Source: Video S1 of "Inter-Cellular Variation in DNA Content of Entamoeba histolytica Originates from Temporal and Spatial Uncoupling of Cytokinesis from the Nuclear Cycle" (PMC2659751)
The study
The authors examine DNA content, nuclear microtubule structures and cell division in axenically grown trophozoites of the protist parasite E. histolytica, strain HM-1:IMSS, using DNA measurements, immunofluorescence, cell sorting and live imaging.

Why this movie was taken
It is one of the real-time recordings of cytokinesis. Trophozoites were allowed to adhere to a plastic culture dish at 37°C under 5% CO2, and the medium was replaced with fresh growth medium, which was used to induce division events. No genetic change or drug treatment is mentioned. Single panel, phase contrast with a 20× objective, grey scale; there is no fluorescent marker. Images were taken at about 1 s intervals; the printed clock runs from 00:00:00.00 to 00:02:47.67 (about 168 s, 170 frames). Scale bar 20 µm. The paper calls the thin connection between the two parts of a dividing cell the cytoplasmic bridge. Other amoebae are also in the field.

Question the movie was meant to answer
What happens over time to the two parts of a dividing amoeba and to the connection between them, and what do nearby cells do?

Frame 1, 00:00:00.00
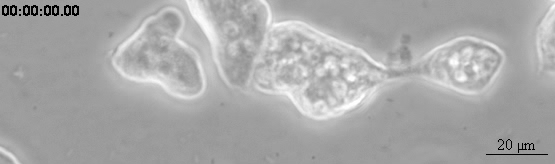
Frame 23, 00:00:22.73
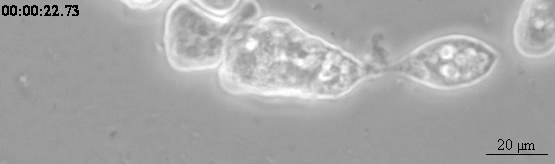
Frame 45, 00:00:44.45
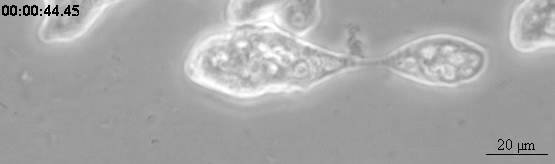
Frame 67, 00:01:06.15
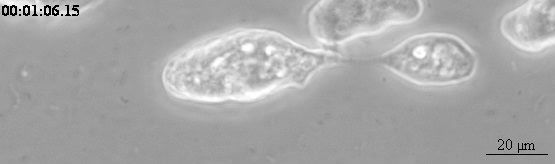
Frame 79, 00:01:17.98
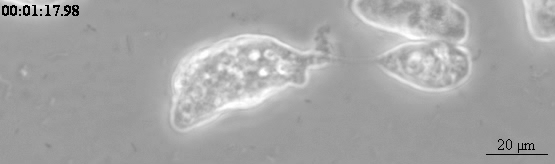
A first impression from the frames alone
The bridge loses most of its thickness with almost no lengthening. Seen: the bridge goes from a few micrometres wide and about 13 µm long at 0 s, to about 11 µm at 44 s, to a hair-thin thread about 14 µm long at 66 s. Inference: at nearly constant length, thinning this large means cytoplasm left the bridge for the bodies. Passive stretching at constant volume would not do this. Capillary-like drainage or active cortical squeezing could, so towing may mainly keep the bridge taut while thinning comes from elsewhere.

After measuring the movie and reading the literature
A thinning amoeba bridge was also being stretched
In one dividing amoeba the link between the halves looked as if it thinned at constant length, but features on and in it moved apart two- to three-fold, so it was stretched while it thinned; whether some of its contents also drained away could not be settled.

Two limits first. Late in the thinning the bridge is near the optical limit and a neighbour passes, so its volume cannot be measured; and features were tracked in one event only.

A dividing Entamoeba is two crawling bodies joined by a cytoplasmic bridge. The first reader saw the bridge shrink from a few micrometres to a hair in 66 s while the necks stayed about 13 µm apart, and inferred that cytoplasm drained or was squeezed out.

The thinning is real: halo-to-halo width falls from 3.9 µm to 2.3-2.6 µm by frames 25-49, and by frame 67 only a faint line remains. The eye-judged neck distance is roughly constant too, but it does not follow a fixed piece of cell. A clump of debris on the bridge starts mid-bridge and ends on the larger half's tail. A dark feature inside the left neck travels with it. The distance from this feature to one at the smaller half's cone grows from 8.7 µm at frame 15 to 22.6 µm at frame 67. A second tracker gives 12.3 to 24.8 µm between frames 16 and 67, while a dish speck wanders only a few pixels. Length at fixed outline width also grows, 21 to 29 µm by frame 57. So the true ends moved into the bodies and hid lengthening, which is the first reader's own refuting condition.

This removes the argument for drainage but does not exclude drainage. Width falls fastest before frame 25, ahead of most of the stretch; apparent volume drops 20-25% over frames 1-13 and then rises, which shows the test is biased; and darkness times length is lower by frame 78. In Video S3 the bridge thins while lengthening from 16 to 29 µm, though somewhat more than fixed-width length predicts. Thinning with lengthening is thus 2 of 2 measured events; thinning at constant length is 0 of 1 other testable movie. S2 is covered by neighbours. S3 also shows one abrupt loss of contrast with recoil of both cones, a lead from one event with focus uncertain.

Seen: thinning, and separation of features. Untested: the force behind either.

The source paper already says the halves pull apart, extending a bridge that is severed mechanically; Figure S2A starts after this thinning. Reviews and Acanthamoeba work describe the same kind of division. What is left is a measured detail of ordinary bridge stretching. Score it low.

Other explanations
1. Drainage by capillary pressure or cortical squeezing at fixed length (first reader). For: flat eye-judged length; early 20-25% apparent volume loss and early width loss ahead of stretch; Laplace pressure in Dictyostelium models; abrupt step in S3. Against: features separate 2-2.8-fold, so the fixed-length premise fails. As the main cause about 0.2; as a contribution beside stretch about 0.5.
2. Clump slides towards the tail by surface flow, without stretch. For: beads move by cortical flow on dividing Dictyostelium, though towards the furrow. Against: an interior neck feature travels with the clump. About 0.08.
3. Flattening to a ribbon. The projected width falls; depth was not measured. About 0.05.
4. Focus or halo artefact. Passing cell and focus affect frames 54-72, but stretch and thinning are clear by frame 45. About 0.03 as the whole cause.

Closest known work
Nearest: PMC2659751 (source, opened): the same event; parts pull apart, the bridge extends and is severed mechanically. Left as new: only the feature-separation numbers and the clump's change of place, one event, supporting detail.
PMC6881465 (opened, passages): review; Entamoeba divides by cytofission, bridge severed as cells pull apart, no convincing myosin II ring; no strain data.
PMC7374626 (opened, passages): Acanthamoeba 'stretchy cytokinesis', halves move apart until the bridge breaks; another amoeba, no marker tracking.
PMC3343096 (opened, passages): Dictyostelium furrow thinning by protrusion, myosin II and Laplace-like pressure that moves cytoplasm out; nearest to the drainage idea, but stops before severing.
PMC6562445 (opened, passages): cortical flow carries beads on dividing Dictyostelium; bears on rival 2 only.

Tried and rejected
First contour tracer crossed the bridge and was discarded; the second is used only to frame 57 and has bad frames near debris (for example 21-22, 53). S3 contours failed on the thin bridge from frame 10, so only W<8 µm is used there afterwards. Automatic left-tip and pair-length readings were contaminated by touching neighbours: they fall from 131 to 101 µm and then rise to 107 µm, so they do not support lengthening, but they measure neighbours as well and were discarded. Integrated darkness times length was not relied on: phase contrast is not linear in thickness and frame 55 is contaminated. My earlier statement that 2.8-fold stretch explains the width at frames 25-49 compared different times and is withdrawn. Feature tracking in S3 was not run.

